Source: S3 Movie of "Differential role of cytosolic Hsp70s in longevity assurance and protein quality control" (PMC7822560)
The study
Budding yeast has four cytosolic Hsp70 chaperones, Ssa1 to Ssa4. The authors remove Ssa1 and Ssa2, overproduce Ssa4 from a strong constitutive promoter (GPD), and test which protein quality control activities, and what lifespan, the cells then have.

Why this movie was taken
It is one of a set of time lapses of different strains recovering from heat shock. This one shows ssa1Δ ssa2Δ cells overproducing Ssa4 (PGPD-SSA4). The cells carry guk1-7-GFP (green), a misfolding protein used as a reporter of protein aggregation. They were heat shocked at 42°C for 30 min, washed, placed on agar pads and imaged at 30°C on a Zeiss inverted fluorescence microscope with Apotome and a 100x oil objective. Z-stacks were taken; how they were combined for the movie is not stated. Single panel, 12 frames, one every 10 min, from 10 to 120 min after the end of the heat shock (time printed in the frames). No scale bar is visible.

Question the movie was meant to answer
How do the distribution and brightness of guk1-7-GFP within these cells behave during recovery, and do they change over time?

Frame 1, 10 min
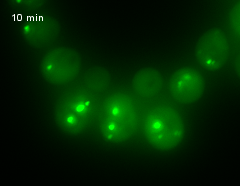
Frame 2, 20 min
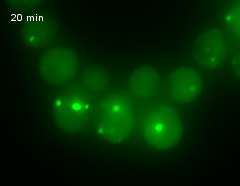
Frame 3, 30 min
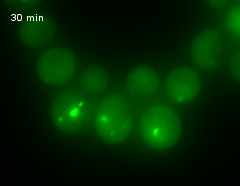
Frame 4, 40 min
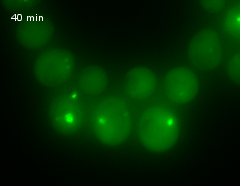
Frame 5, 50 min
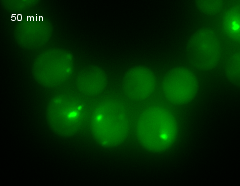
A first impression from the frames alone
Aggregates in one cytoplasm have different fates, and size does not predict which survives. Seen: at 10 min the left cell holds a large inclusion, a small satellite beside it and a bright second focus larger than the satellite. The second focus is already smaller at 20 min and faint by 30-40 min. A faint focus, probably the same one, then persists to 120 min. The smaller satellite stays bright and compact in every frame where it can be resolved. In the middle cell, the second bright focus also weakens between 10 and 30 min while one main deposit remains. Inference: simple surface-limited dissolution predicts that the smallest aggregate goes first, and Note 1 suggested this. Here the small satellite outlasts the bigger focus although both share the same chaperones. The foci may differ in material state, age (before or during heat shock), compartment or chaperone coat, giving a labile class and a resistant class. Focus identity across 10 min gaps and depth are the main uncertainties.

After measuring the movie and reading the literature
Neighbouring protein clumps in one cell fade differently
In one of five yeast cells that held several protein clumps after heat shock, a bright clump faded within about 30 minutes while a smaller one lasted two hours, but across the field smaller clumps usually faded first.

Cause first: nothing in this movie tests it. There is no compartment or chaperone marker, frames are 10 min apart, the main deposits are clipped in most frames, and the z treatment is not stated.

What is seen is narrow. After heat shock, cells lacking Ssa1 and Ssa2 but overproducing Ssa4 carry several foci of the misfolding reporter guk1-7-GFP. In one of five multi-focus cells, the left one, a bright second focus falls from a focus:cytosol ratio of 3.9 at 10 min to 1.9 at 30 and 1.4 at 40 min. A satellite about 3.5 times dimmer at the start keeps 2.3-3.0, though it too loses about a quarter of its 10 min ratio by 120 min. Cell rims sharpen over this period, and blurring the focus to its 30 min signal would make it at least five times larger in area than observed. Loss from an optical section is not excluded. In the middle cell two near-equal foci diverge, but the main one also loses about 40% by 30 min and later recovers.

Against the wider claim, size does predict survival across the field. Over 16 foci, fitted size and signal at 40 min correlate (rho +0.69, p=0.003); all seven small foci were lost or faint, and nine of eleven informative within-cell pairs follow size. Of the two inversions only the left-cell one exceeds measurement error. Among the nine larger foci the relation is not significant (p=0.15), so size may matter less there, but this sample cannot say. Also against permanent loss, some foci that faded in other cells were followed by a comparable focus later.

The other movies do not give a clear repeat: one wild-type cell is suggestive, while the ssa1Δ ssa2Δ and hsp104Δ movies mostly show persistence.

The most likely reading, at about 45%, is that the foci are different known deposit types. It is an inference from other work: guk1-7 cells usually have three aggregates, one nuclear and without Hsp104 (PMC9636550); the reporter goes to both nuclear and peripheral sites, and the peripheral one clears more slowly; heat-induced bodies dissolve while age-associated deposits stay. Simple size-related clearance with one exception is the main rival. Hsp104 binding is an unlikely discriminator, because this strain shows almost no Hsp104 foci.

The source paper plots one focus per cell; for this strain the mean drops, then flattens, and the authors suggest a different mechanism. A mixture of labile and resistant foci could give that curve. The single-focus traces in S10 Table, unavailable here, could test it. What is new is one example, not a rule.

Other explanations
1. Size-related clearance with one exception (about 25%). For: rho +0.69, 9 of 11 within-cell pairs follow size. Against: the left-cell inversion, and no significant relation among the 9 larger foci.
2. Identity swap or coalescence (about 15%). For: second focus positions at 10/20/30 min are (70,119), (58,103), (60,119), steps of 16-20 px, so links are uncertain. Against: the main deposit's fit does not rise (15,135 to 12,931 between 20 and 30 min), though those pixels are clipped. Between 10 and 20 min it rises by about 760, within scatter.
3. Depth or projection (about 10%). Against: rim sharpness and compact width. For: z handling of the movie is not stated and the Apotome can section optically, so a focus leaving the section is not excluded; foci fade and return in the two upper-left cells and the upper-right edge cell (for example 1869, 300, 586, 513, then 1796 at 90 min).
4. Satellite resupplied by the main deposit, or in a bud or neighbour (about 5%). For: it stays 7-23 px from the deposit and near the rim. Untested.

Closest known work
Nearest, opened by passages: PMC9636550. Same reporter; guk1-7 cells mostly have three aggregates, one Hsp104-free and usually nuclear; aggregate lifespan measured by time lapse. Differs: wild-type Hsp70, 38°C; no size versus fate comparison of foci within a cell in the passages read.
PMC4635334 (opened by passages): after 42°C for 30 min Q-bodies dissolve while age-associated deposits are stable. Differs: Hsp104 reporter, wild type.
PMC5331209 (opened by passages): review; Guk1-7 at JUNQ/INQ and IPOD; IPOD persists longer after stress.
PMC9845930 (opened by passages): nothing on per-focus fate.
PMC7568574, PMC6813348, PMC11372896: search openings only, not opened.
Left as new: one left-cell example of a smaller focus outlasting a larger one in ssa1Δ ssa2Δ cells overproducing Ssa4. Different aggregate types having different lifetimes is known.

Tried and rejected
Global focus drift: not supported, rims sharpen. Widefield defocus of the second focus at 30 min: not supported by width; optical-section loss not excluded. Bleaching or frame scaling: cannot give opposite trends within one cell. Size-independence across the field: not supported, although the trend is not significant within the 9 larger foci. The first version called size ranks from clipped signal; refitting with clipped pixels masked changed two within-cell inversions (left main versus second, middle main versus second) to concordant. Fusion into the main deposit: not supported by fits, not closed. Satellite inside or outside the cell: contours too permissive to decide.

